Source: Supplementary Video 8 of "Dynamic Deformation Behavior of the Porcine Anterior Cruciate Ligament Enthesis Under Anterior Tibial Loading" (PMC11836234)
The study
The authors cut open the ACL attachment site (enthesis) of knees harvested from 6-month-old pigs and film it while a 6-axis robot replays the three-dimensional motion recorded from the same knee when intact, under anterior tibial force. They ask how ligament fibres are oriented relative to the bone at and away from the attachment.

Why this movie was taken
It is one of eight videos of the attachment under load. The file has no descriptive caption; from file order and the enlarged view it is probably the posterolateral bundle at the tibial attachment, at full extension, but this is not certain. The tissue is ex vivo and unstained, seen in colour by a digital microscope facing a section cut parallel to the ligament fibres and perpendicular to the attachment surface. Single panel. Anterior tibial force goes from 0 to 200 N; motion was applied at 0.2 mm/s and playback is about 5x real speed. No clock or scale bar is printed.

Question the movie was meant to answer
How, if at all, do the ligament fibres and their angle to the bone change near the attachment as the load increases?

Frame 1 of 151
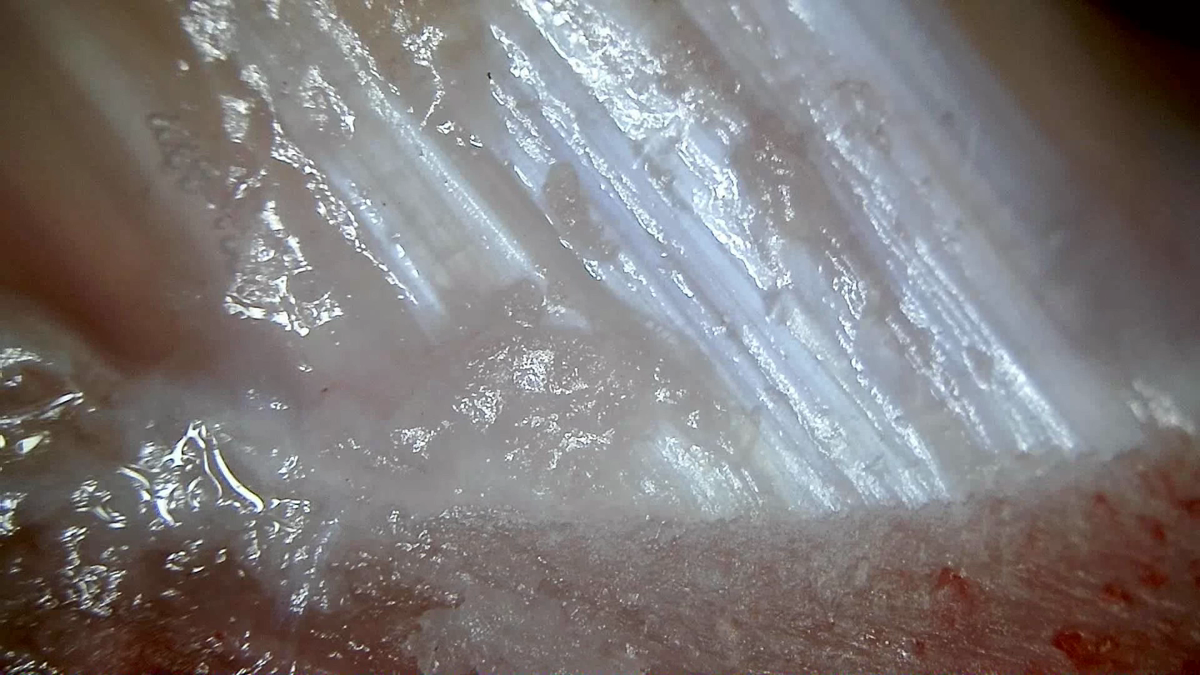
The anterior cruciate ligament meets bone here at its enthesis, where parallel fascicles, mostly type I collagen, pass their tension into a much stiffer tissue. In ligament entheses generally, fibres cross uncalcified and then calcified fibrocartilage before anchoring in bone, a gradient thought to limit stress concentration. The fascicles are the pale, glossy cords, separated by duller, probably looser interfascicular tissue. They descend to a thin translucent zone, probably fibrocartilage, over bone whose blood-stained spots are likely opened marrow spaces. Unstained tissue cannot show the tidemark or the cells, and because the knee is ex vivo, any response will be passive mechanics of the matrix.

Anterior tibial force will pull on this attachment, testing whether fibres stretch, slide past one another or rotate, and whether the fibres at the bone turn as much as those farther away.

At the start, presumably near 0 N, the main fascicles already run fairly straight and meet the bone obliquely, at roughly 50–60°, so they are not grossly slack. Fine cross-banding on some fascicles may be residual collagen crimp, which would leave slack to take up before the fibres stiffen. Other fascicles disappear beneath a mound of soft tissue, so their insertions cannot be followed.

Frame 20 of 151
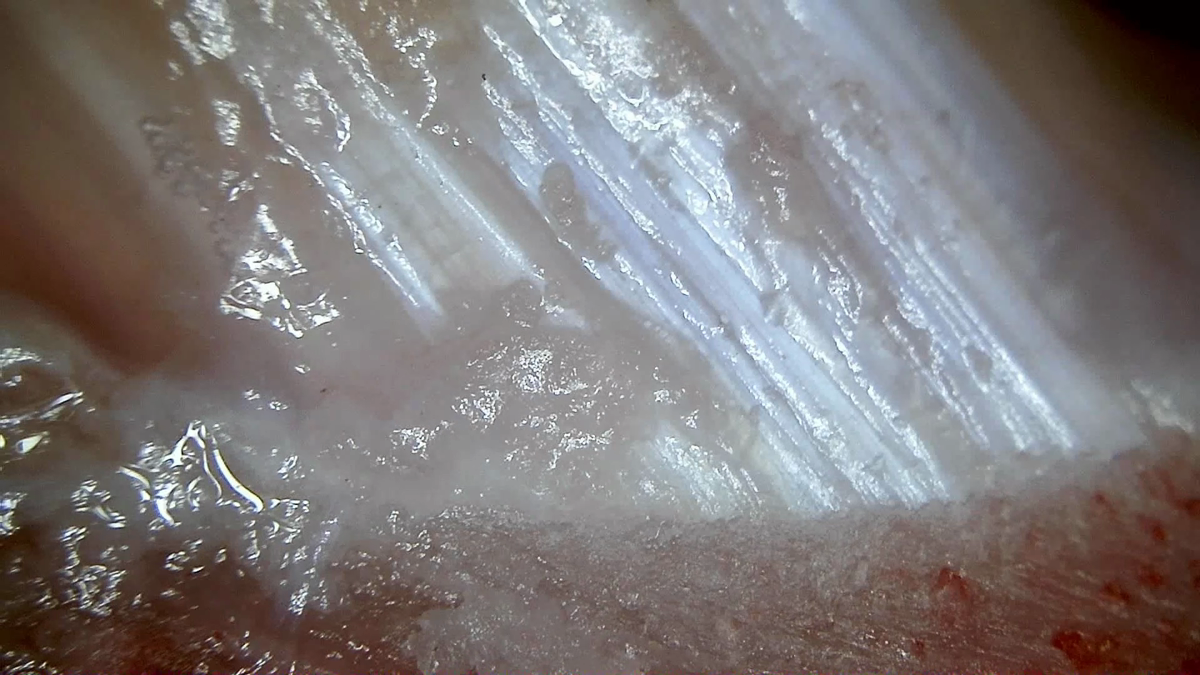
The ligament is just starting to take up load, and the bone acts as a fixed anchor. Marrow spaces and the visible fascicle ends at the interface hold their places, while the fascicles farther up, with the soft tissue stuck to them, drift slightly away from their insertions and toward the bone surface. This gradient suggests the fibres are leaning over about their attachment, perhaps with a little stretch. Any change in angle is probably under a degree or so, too small to tell whether fibres at the bone turn less than those above.

The fine beading along one fascicle edge becomes less distinct and its surface highlights smoother, while the coarser cross-bands beside it persist. That would fit early crimp straightening, the low-stiffness "toe" response known in ligaments, but a slight tilt of the wet surface could look the same. No fibre visibly tears or pulls out, and no sliding between fascicles is clear yet.

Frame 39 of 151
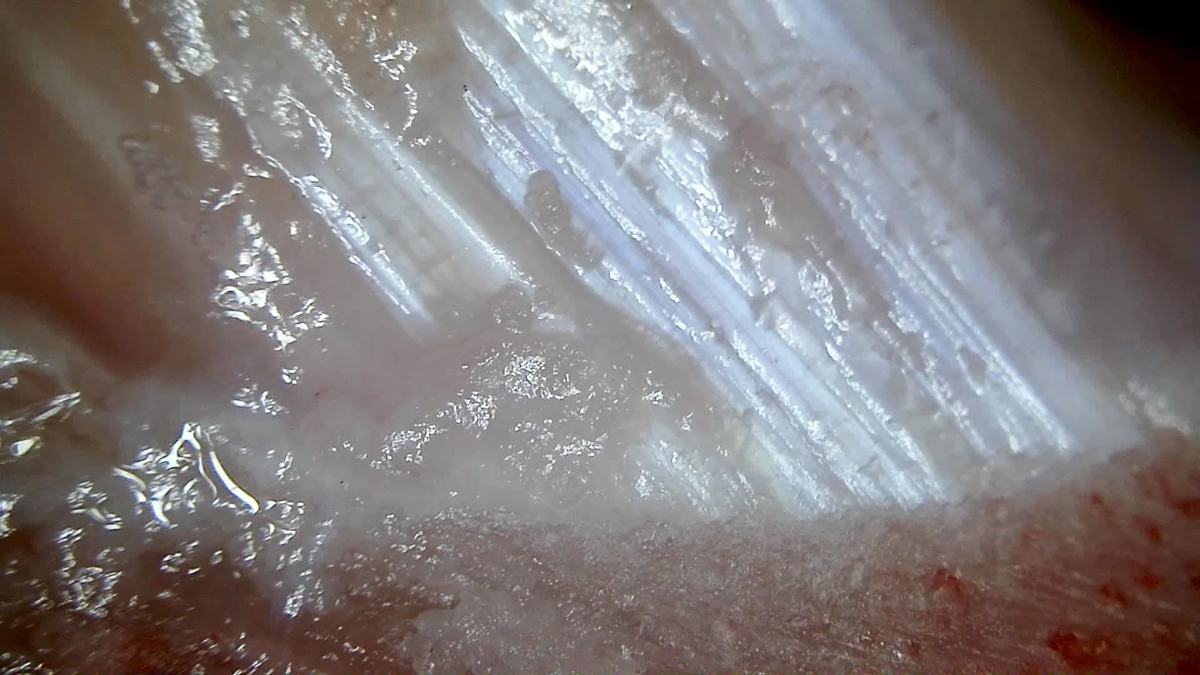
The fascicles now rotate clearly about their attached ends, so the attachment is behaving more like a hinge than a simple pull. Tissue carried on the upper fascicles moves mainly sideways and toward the bone surface, only slightly away along the fibre axis. The movement falls toward the insertion, where fibre ends travel little farther than the marrow spaces. The bone itself has begun to shift, by about a quarter of the travel of the tag on the central fascicle and mostly in the last ten frames, so only the remainder is deformation. Relative to the bone, the fibres have leaned over by roughly one and a half to two more degrees, with perhaps a percent of lengthening.

The edges of the central fascicles look slightly curved, steeper in the last stretch before the bone, which could mean that the stiffer interface resists turning and that bending is taken up just above it. This curve was already present at the start, so a local increase is not yet established.

The soft mound near the bone lags behind the fascicles emerging above it, so the looser tissue is probably shearing. Coarse cross-bands persist in the neighbouring fascicle, weakening the case for widespread crimp loss. No tear or pull-out is visible.

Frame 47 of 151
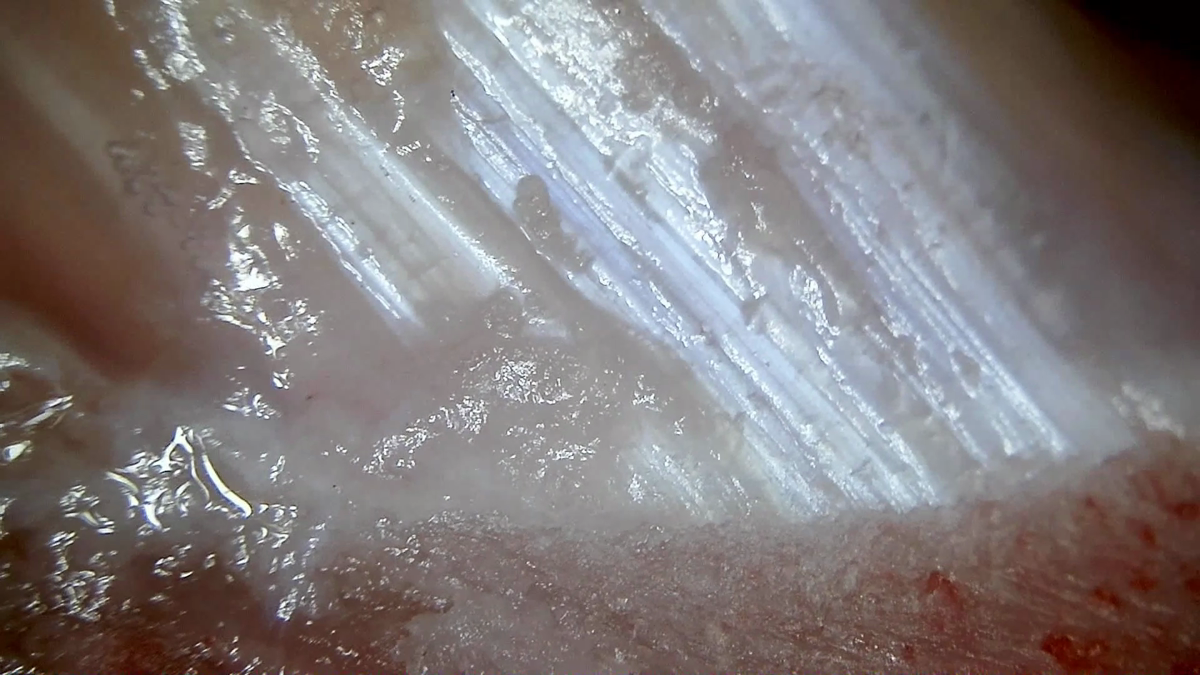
The bone now moves along with the ligament, while the fascicles keep leaning over their anchored ends. The marrow spaces cover about three-fifths of the path of the dark tag on a central fascicle, a much larger share than before, so most of this step is shared travel. This is probably give in the mount or the robot path, not tissue strain. Relative to the bone, the tag and the fibre tips above it still move sideways and slightly toward the bone surface, which fits about half a degree more lean. Fibre ends stay with their marrow spaces, and any added stretch is well under a percent.

Cross-bands in the neighbouring fascicle remain, while the highlight along its edge breaks from a smooth streak into scattered points. Crimp straightening should not produce that; a tilting surface or thinning fluid film more likely does, so smoothing of this edge is weak evidence for crimp loss.

The base of the soft mound travels almost with the bone, and its top about halfway between bone and fascicle, so shear is probably spread through this looser tissue. The curve near the insertion is not clearly sharper, and no fibre visibly tears.

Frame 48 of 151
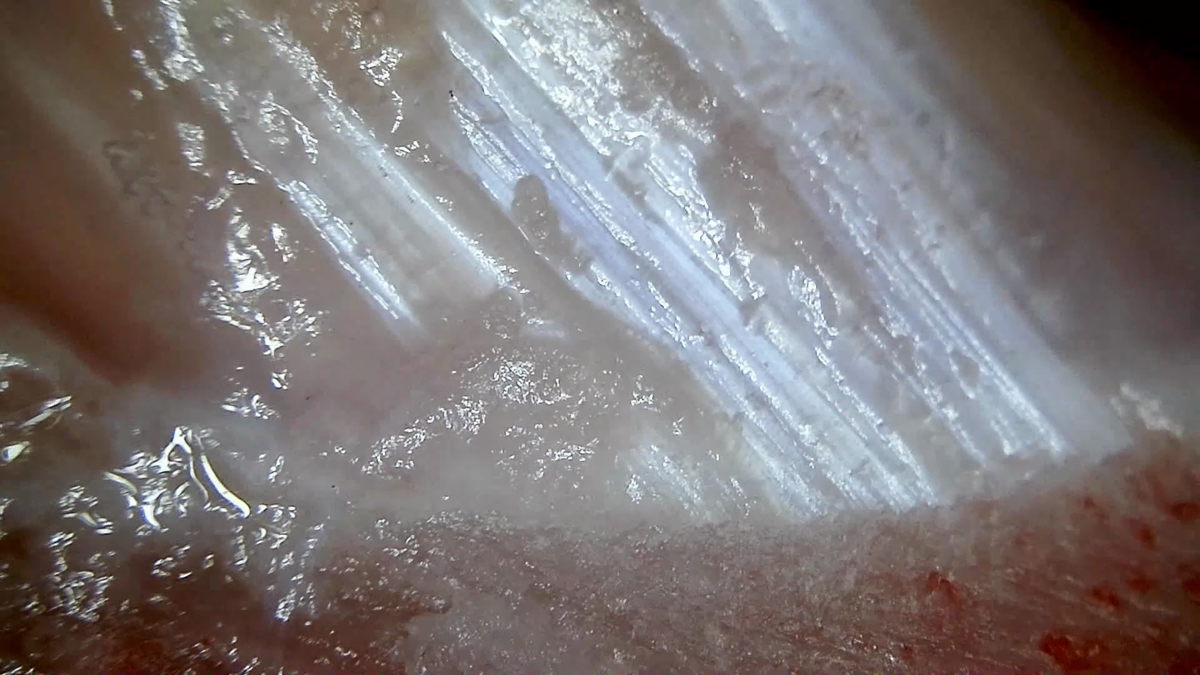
The attachment shows no distinct new response over this single frame step. The tag on the central fascicle shifts sideways by only a hair, and the marrow spaces, fibre ends and soft mound make most of the same small shift, so it is mainly shared travel of ligament and bone. What is left over would fit the slow, continuing lean of the fascicles, but it is too small to count as a measured rotation or stretch. Bone and ligament dim together at once, as a camera exposure step would produce, so this is not a tissue response.

The lack of any jump is still informative. No fascicle snaps, recoils or slips abruptly past its neighbour, as might be expected if fibres or the looser tissue between them were failing. The cross-bands and the gentle curve near the insertion also look unchanged, so this step neither supports nor weakens the idea that bending is taken up just above the interface.

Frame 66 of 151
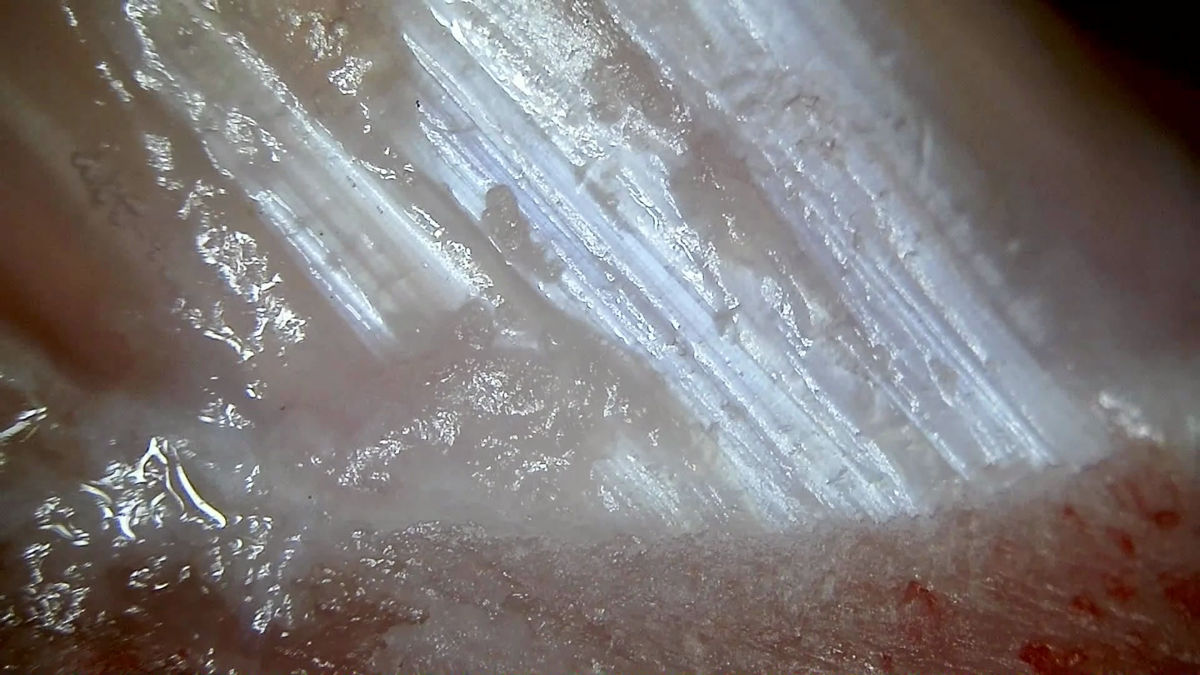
The whole attachment now moves with its bone, and on top of this the fascicles lean only a little further. The marrow spaces shift steadily in the same direction as the ligament, covering roughly three-quarters of the distance travelled by the tag on the central fascicle. This shared shift is probably the robot-driven motion or slight give in the mount, and it says nothing about tissue strain. Relative to the bone, the fascicles turn by roughly half a degree to a degree more, slower per frame than when the lean first became clear. Any lengthening, around a percent at most, is too small to trust.

The fibre ends travel almost with the marrow spaces, so the anchorage still holds. The base of the soft mound also stays close to the bone, but its top goes about halfway toward the fascicle's travel, so the looser tissue is still being sheared from bottom to top. Cross-bands persist in the neighbouring fascicle, giving no sign of widespread crimp loss, while its changing edge highlights again suggest fluid or surface tilt. The curve near the insertion is not measurably sharper, and no fascicle tears or slips.

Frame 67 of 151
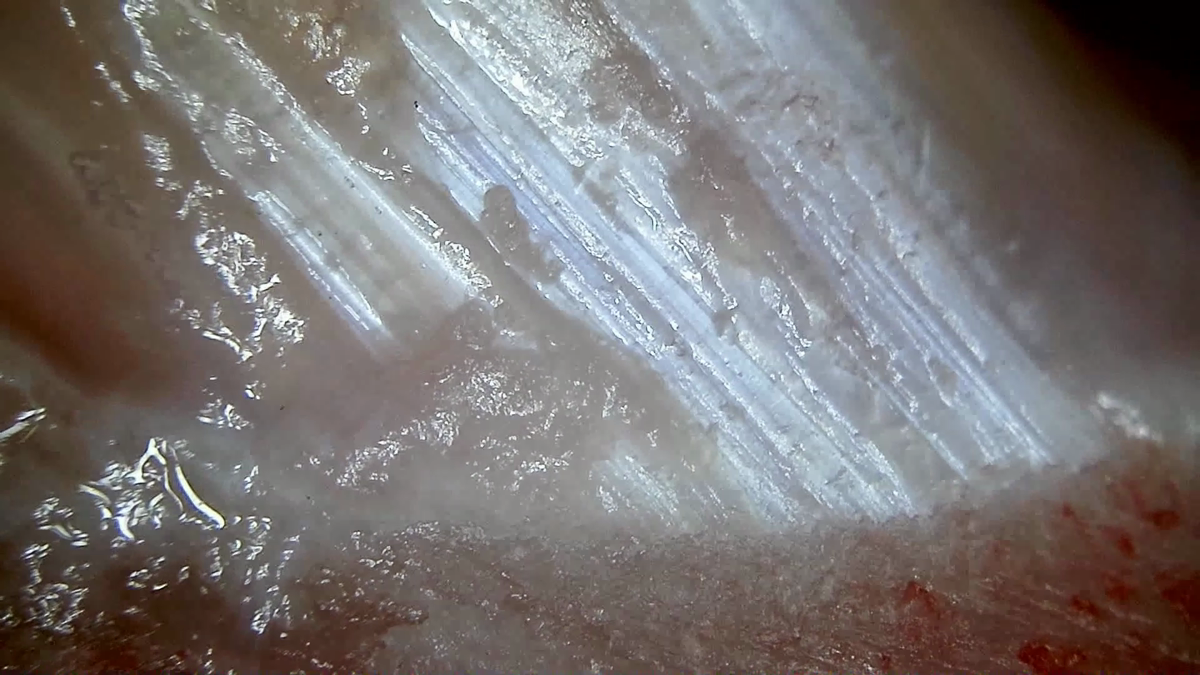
The attachment shows no measurable mechanical change over this single step. The tag on the central fascicle shifts by at most a hair, most of it shared with the bone, and the fibre ends, soft mound and marrow spaces hold their positions relative to one another, so no added rotation, stretch or interfascicular sliding can be claimed. The cross-bands in the neighbouring fascicle and the gentle curve near the insertion also persist.

Bone and ligament both dim at once by a similar amount, so this is almost certainly a camera exposure step rather than blood or water being squeezed from loaded tissue. Fluid leaving a collagen matrix would be expected to change the tissue more gradually and unevenly.

The absence of recoil or a sudden gap at the interface fits an anchorage that is still intact, with the passive matrix carrying load without visible failure.

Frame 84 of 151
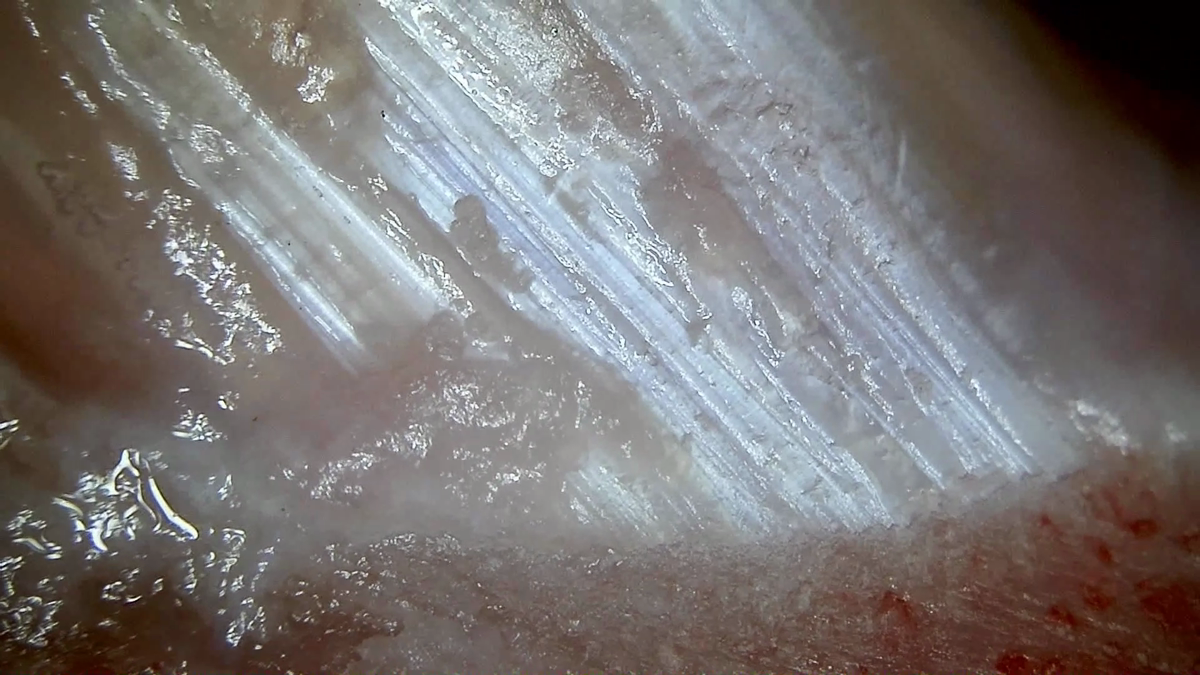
The ligament and its bone now travel almost as one piece, so most of this interval is whole-specimen motion with little deformation. The marrow spaces make up roughly three-quarters or more of the steady shift seen in the tag on the central fascicle. Relative to the bone, the fascicles lean by only about half a degree more in the same direction as before, with no lengthening that can be separated from error.

The fibre ends stay level with their neighbouring marrow spaces, so the anchorage still carries the fascicles without pull-out. The fibres just above the bone turn at least as much as those farther up, so this interval gives no support to the idea that the stiff interface holds them back.

The soft mound and the visible end of the neighbouring fascicle may have settled slightly toward the bone, perhaps as leaning fascicles press on looser tissue, though this is near the limit of what can be judged. That fascicle's cross-bands are as distinct as before and keep their places along it, so crimp loss remains undemonstrated.

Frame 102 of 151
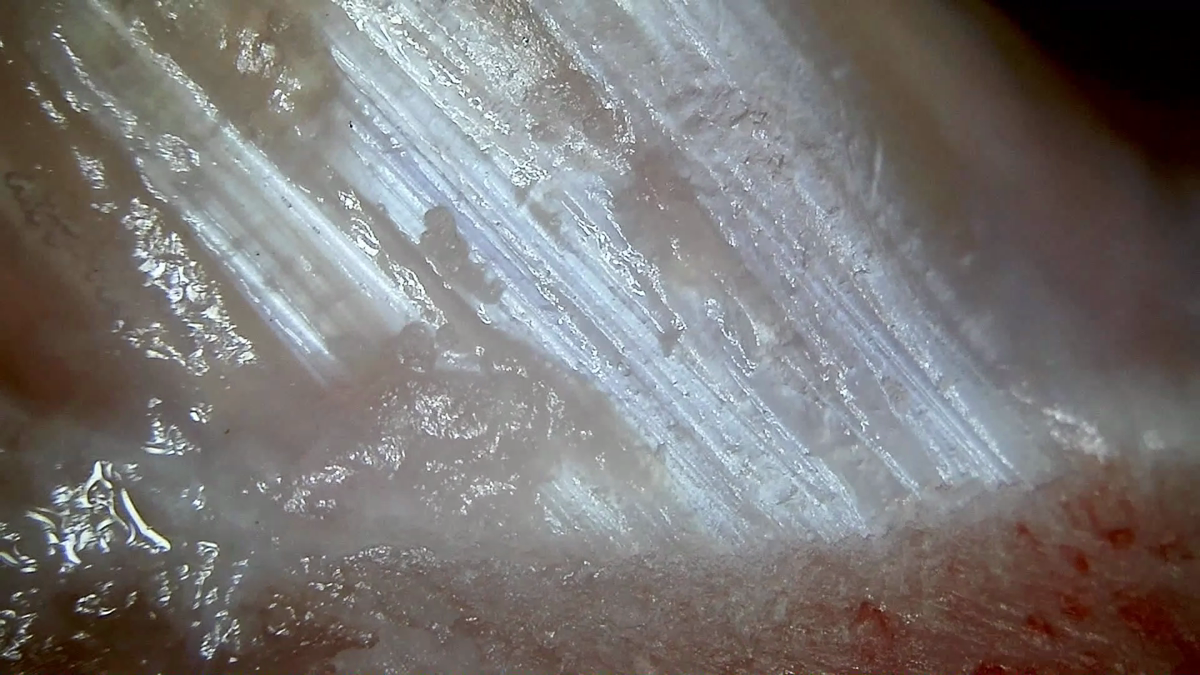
The attachment again moves mainly as one body with its bone, while the fascicles keep leaning slowly over their anchored ends. The marrow spaces account for roughly four-fifths of the tag's steady sideways travel and nearly all of its slight shift toward the bone side. The remainder fits only about a third of a degree more lean, perhaps with up to a percent of lengthening, though that is within reading error. As force presumably keeps rising, less of each step appears as lean, which would fit a ligament that is tautening, though the prescribed path could do the same.

The fibre ends stay close to their neighbouring marrow spaces, so there is no sign of pull-out. The gentle curve near the bone is not measurably sharper, and fibres just above the interface lean about as much as those farther up.

The soft mound may again settle slightly more than the bone, weakly supporting the idea that leaning fascicles compress or shear this looser matrix. Cross-bands remain in the neighbouring fascicle even this far into the motion. Either its fibres carry little of the load, or the bands are not crimp.

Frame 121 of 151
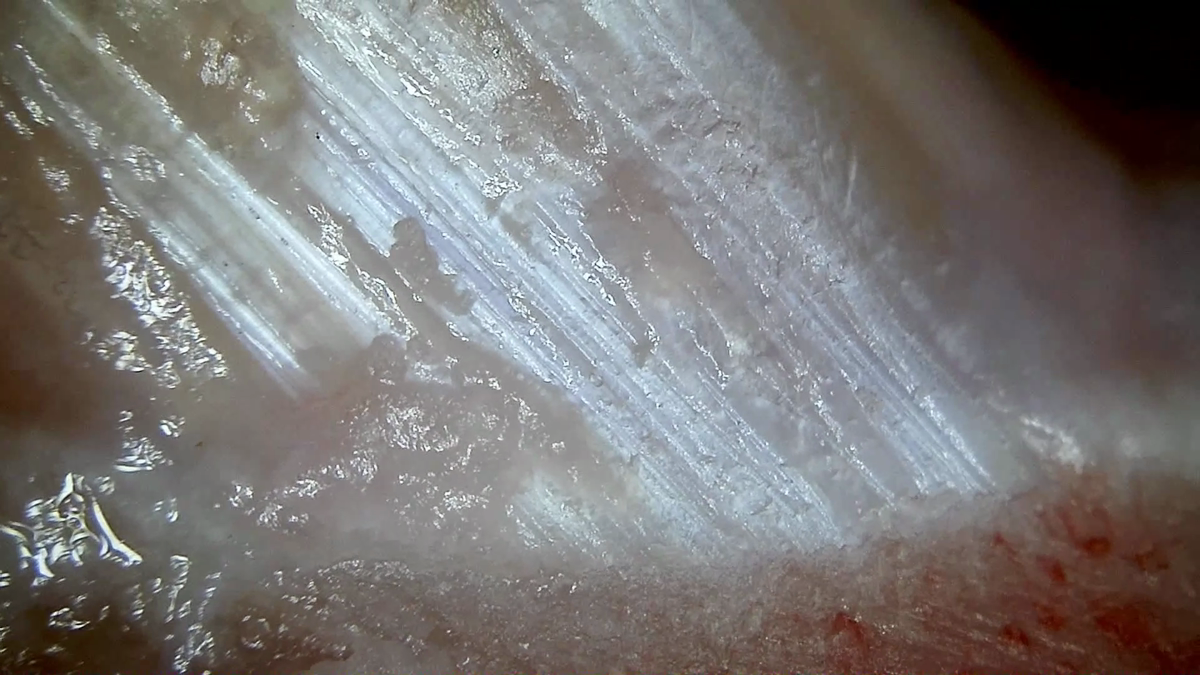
The ligament and its bone keep travelling together at a steady pace, and the fascicles add only a small further lean. The marrow spaces cover roughly four-fifths of the tag's sideways path and nearly all of its slight drop. The uppermost central fibres go a little farther than the tag, and the fibre ends stay close to the bone's own motion. This height gradient fits slightly under half a degree more rotation about the anchorage; any lengthening, at most about a percent or so, is within reading error.

The neighbouring fascicle turns as well as travelling: its upper part goes noticeably farther sideways than its visible end, by an amount that fits a lean similar to that of the central fibres. Interfascicular matrix may be dragging it along, or it may continue, loaded, beneath the mound. Its coarse bands persist, and fine beading shows along its edge even though the lean is now greater, so beading probably follows lighting and surface fluid more than load.

The curve near the insertion is not measurably sharper. No tear, slip or pull-out appears, so the matrix is still deforming gradually.

